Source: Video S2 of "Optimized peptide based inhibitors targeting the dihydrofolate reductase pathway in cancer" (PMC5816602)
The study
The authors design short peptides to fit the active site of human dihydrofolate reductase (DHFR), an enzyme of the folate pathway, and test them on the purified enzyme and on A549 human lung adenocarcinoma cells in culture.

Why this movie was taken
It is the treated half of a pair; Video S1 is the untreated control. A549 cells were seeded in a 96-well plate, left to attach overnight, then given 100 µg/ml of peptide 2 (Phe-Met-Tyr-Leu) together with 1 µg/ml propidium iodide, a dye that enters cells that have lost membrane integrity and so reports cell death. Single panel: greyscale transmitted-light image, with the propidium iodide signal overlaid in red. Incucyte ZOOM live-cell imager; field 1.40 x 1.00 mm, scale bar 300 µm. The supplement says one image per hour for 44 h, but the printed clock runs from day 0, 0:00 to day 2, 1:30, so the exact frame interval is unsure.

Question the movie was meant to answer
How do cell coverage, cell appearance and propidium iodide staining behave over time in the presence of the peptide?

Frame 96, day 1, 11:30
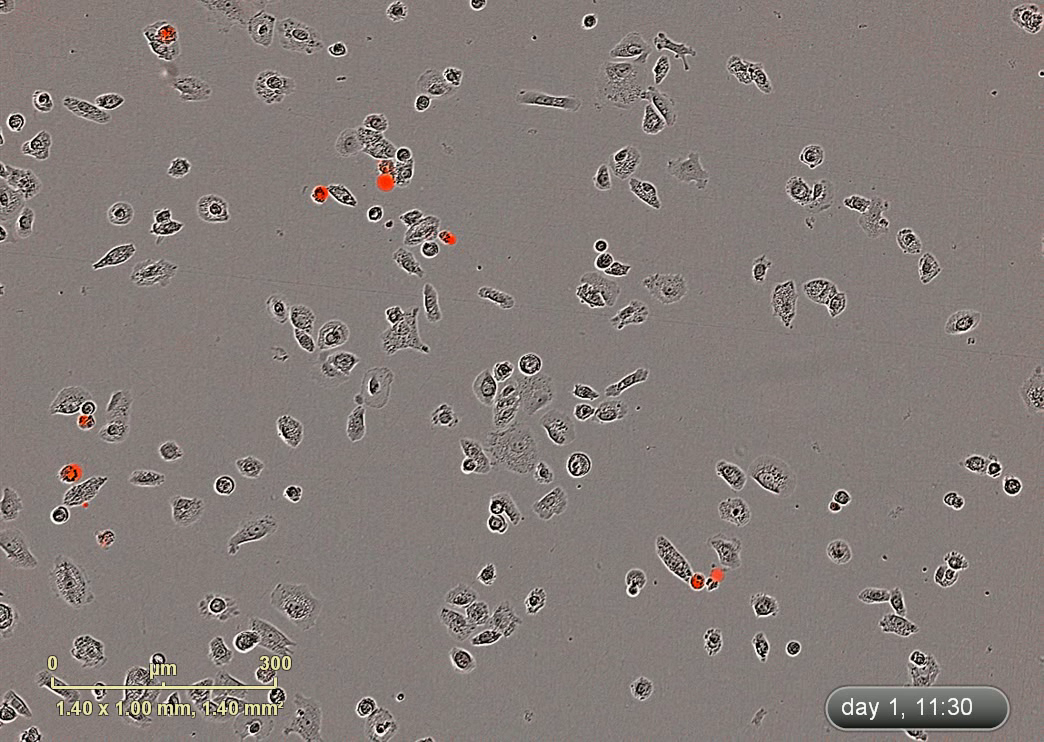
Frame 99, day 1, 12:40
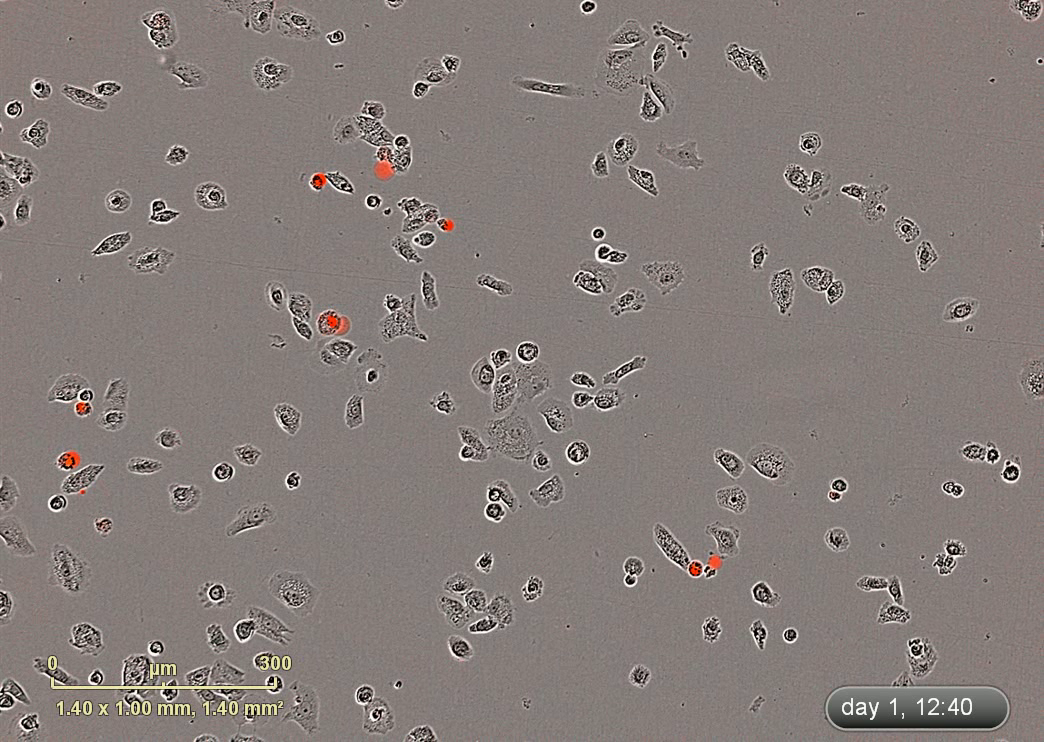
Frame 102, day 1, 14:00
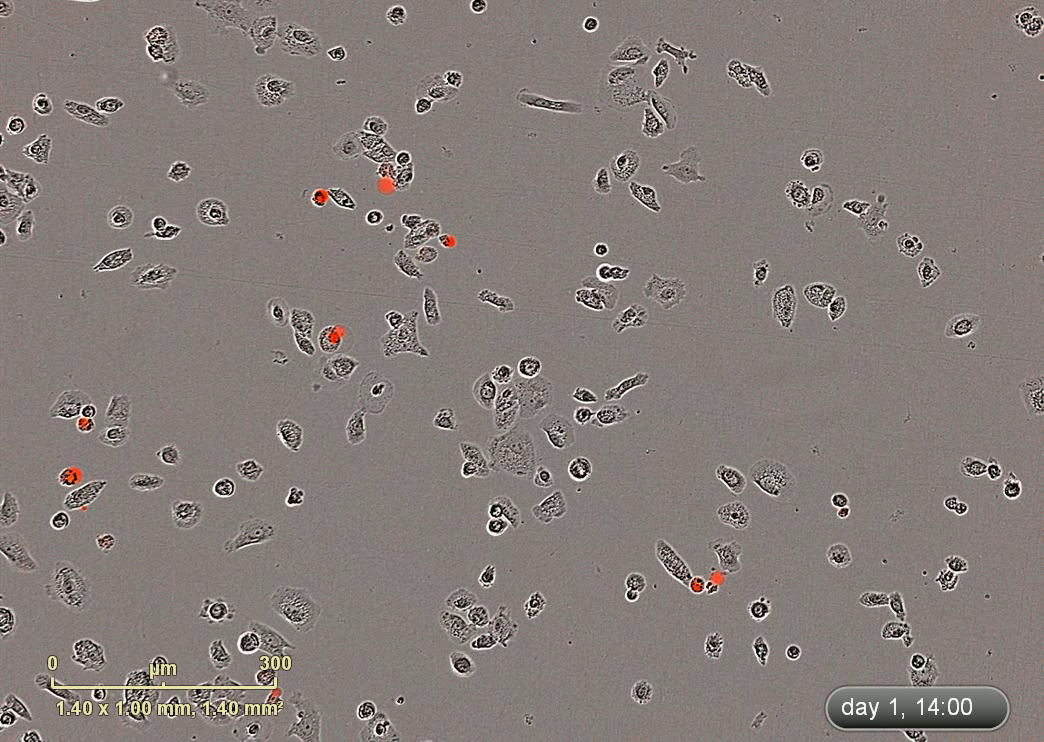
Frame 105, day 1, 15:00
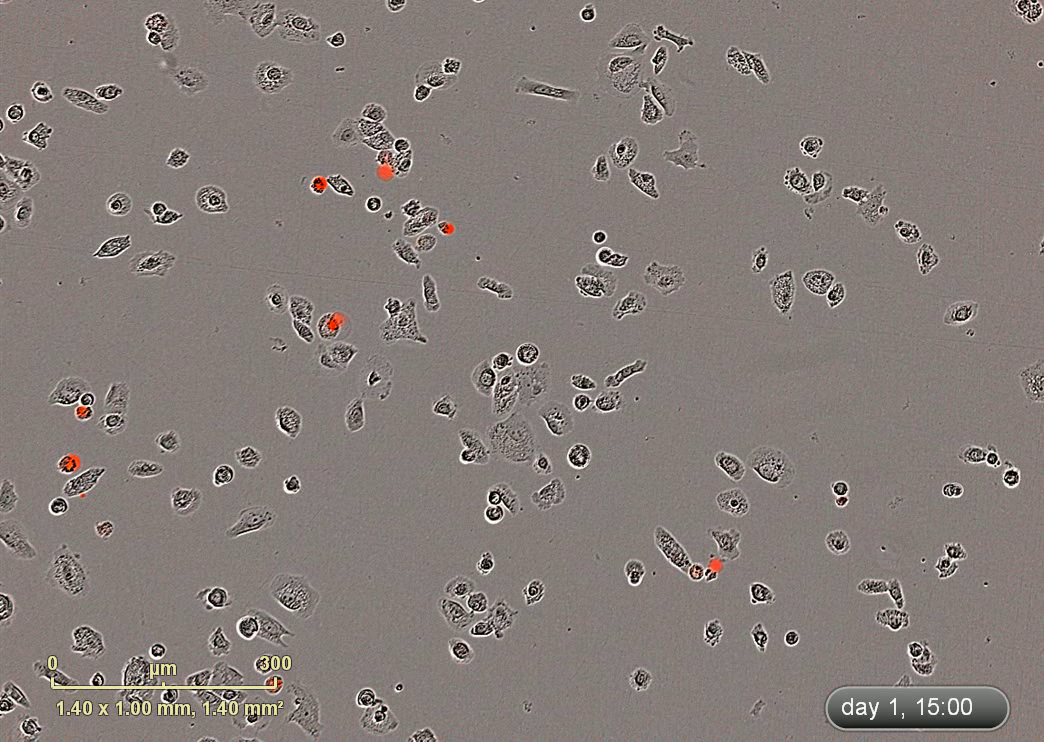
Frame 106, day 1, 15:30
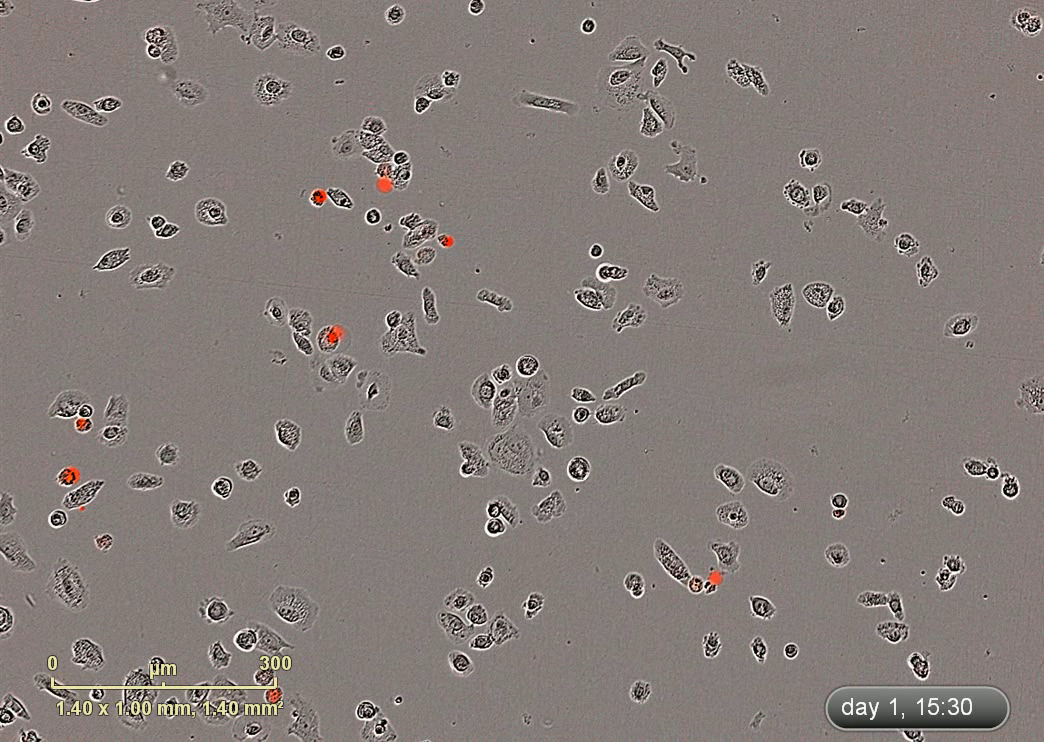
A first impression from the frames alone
Smooth, round propidium iodide discs sit beside cell bodies and persist for many hours. Seen: several corpses carry a smooth round disc of dye partly or mostly outside the dark body. The offset direction differs: below the body in the upper-central and isolated lower-left cells, to the right in the lysed cell left of centre. The upper-central disc lasts from day 1 11:30 to the end, about 14 h. Around the lysed cell a thin ring is visible in transmitted light at the halo edge. Established: propidium iodide is bright only when bound to nucleic acid, and dying cells can form large membrane balloons. Inference: nucleic acid has entered a blister that retains it, or nuclear material has been expelled into it. A freely open balloon should lose the signal by diffusion, so 14 h of retention needs gel-like chromatin, resealing, or an out-of-focus nucleus in a raised cell.

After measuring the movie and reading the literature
Balloons on dying cells hold nucleic-acid dye
Round balloons beside dying lung cancer cells light up with a nucleic-acid dye, and in one untreated cell the stain was measured leaving a compact, probably nuclear, spot as the balloon filled and then faded.

What could not be tested comes first. These movies carry one dye in a rendered overlay, with no nuclear or membrane marker, enzyme treatment or z-stack. Whether the discs hold DNA or RNA, and what keeps it there, is therefore inference.

The discs are real. About 14 of 19 treated corpses and 3 of 7 control corpses carry one, judged by eye, pointing in different directions within a frame. The upper-central disc appears between two frames after the cell has blebbed and rounded and is present in 36 of 36 frames to the end. It shrinks from 24 to 16 um while its core brightens, although its total red halves; the isolated lower-left disc also shrinks and brightens, and the disc beside the elongated cell keeps its size. Long life is not a rule: the earliest treated disc fades, and the control balloon is above half its peak for only about 3 h.

The strongest evidence is one untreated cell. Three balloons flush red, the large one then clears, and the stain sits in a compact spot that is probably the nucleus. Over frames 25-29 that spot falls from 74 to 23 while the balloon rises from 31 to 90, then fades. Defocus or misregistration would not produce this order. Two treated cells look similar by eye: clearing, a plume, then filling of an outlined balloon. That is 3 of 26 corpses.

Three results cut against a simple transfer. Total red in the control window about doubled. The bright spot in the treated cell left of centre never empties. And the other treated discs examined closely show no clear empty-then-refill step. I therefore claim only that membrane balloons at lysis take up nucleic acid from the dead cell, probably in part from the nucleus. Some discs may be whole expelled nuclei.

It is not a peptide effect, since the clearest case is untreated. Half-life counts, 11 of 22 treated tracks against 6 of 7 control tracks, are too confounded to claim longer retention.

The source paper uses the dye only to count dead cells. Its Fig. 5c counts differ from these two fields. The Fig. S8 image was not opened; its caption is confluence.

Dye-positive bubbling A549 cells are published as pyroptosis, nuclear contents entering a bubble after UV/cold shock, and chromatin expulsion from apoptotic tumour cells. What remains new is the order of clearing and refilling, measured once and seen twice more: a modest new case of a known kind. Object counts of this dye may include balloons as well as nuclei.

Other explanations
1. Whole nucleus expelled into or as the disc: about 10% overall, and open for the stable disc beside the elongated cell. Against elsewhere: bright spot remains in the body.
2. Out-of-focus nucleus in a raised cell: about 7%. Against: thin outline in transmitted light, red-free balloon before filling, spot and balloon seen separately in the control and the cell left of centre. Not excluded for discs lacking that sequence.
3. Gas-bubble 'bubbling cell death': about 3%. Similar shape, but described after UV/cold shock, retarded at 37 C, PI in condensed nuclei.
4. PI-stained cytosolic RNA or other binding only: about 3% as the sole source. Plausible for the first flush; less so for refilling that coincides with loss from the spot.
5. Channel misregistration: about 2%. Directions differ within a frame.
6. Peptide effect (a separate question): not supported; the clearest case is untreated.

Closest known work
Nearest: PMC8751435 (opened, passages). A549 cells with Cordyceps extract blow large membrane bubbles and show annexin/PI-positive 'bubbling cells', read as caspase-3/GSDME pyroptosis. Same: cell line, large balloons, PI. Differs: still images; no nucleus-to-balloon order or lifetime in the passages read.
PMC4480731 (opened, passages): UV/cold-shock bubbling death; nuclear EGFP and nucleoli enter one bubble. Same: nuclear content in a side bubble. Differs: stimulus, temperature, PI in the nucleus after bubbling.
PMC10042736 (opened, passages): Padi4-dependent nuclear expulsion with chromatin expansion in apoptotic tumour cells. Differs: extracellular chromatin webs rather than balloons.
PMC9907214 (opened, passages): DNA in microparticles likely derived from apoptotic blebs. Differs: no balloons or kinetics.
PMC10657445 (opened): NINJ1 and permeabilisation; no PI discs in the passages read. PMC3556042 (opened): no match. PMC4726729, PMC3846476, PMC7387414 and PMC7184752: abstracts only.
Left as new: the empty-then-refill order (1 measured cell, 2 by eye) and the lifetimes. Literature coverage was ten searches of open titles and abstracts.

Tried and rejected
- Global channel offset: rejected. Stage jitter was corrected; only the last frame is duplicated.
- Dark disc in blue as evidence of dense content: rejected, because the overlay itself lowers green and blue; only the outline of a red-free balloon was used.
- Peptide specificity: rejected by the control.
- Longer retention with peptide: not supported as a claim. 11 of 22 treated tracks and 6 of 7 control tracks fell below half their peak, but tracks merge and split, late treated deaths are cut off by the movie end, and display background and crowding differ. My earlier draft said 'most treated' and '5 of 7'; both are corrected here.
- Conserved transfer in the control: not upheld; total red about doubled.
- Fixed-threshold area for the upper-central cell includes red in the body, so half-maximum diameter was used.

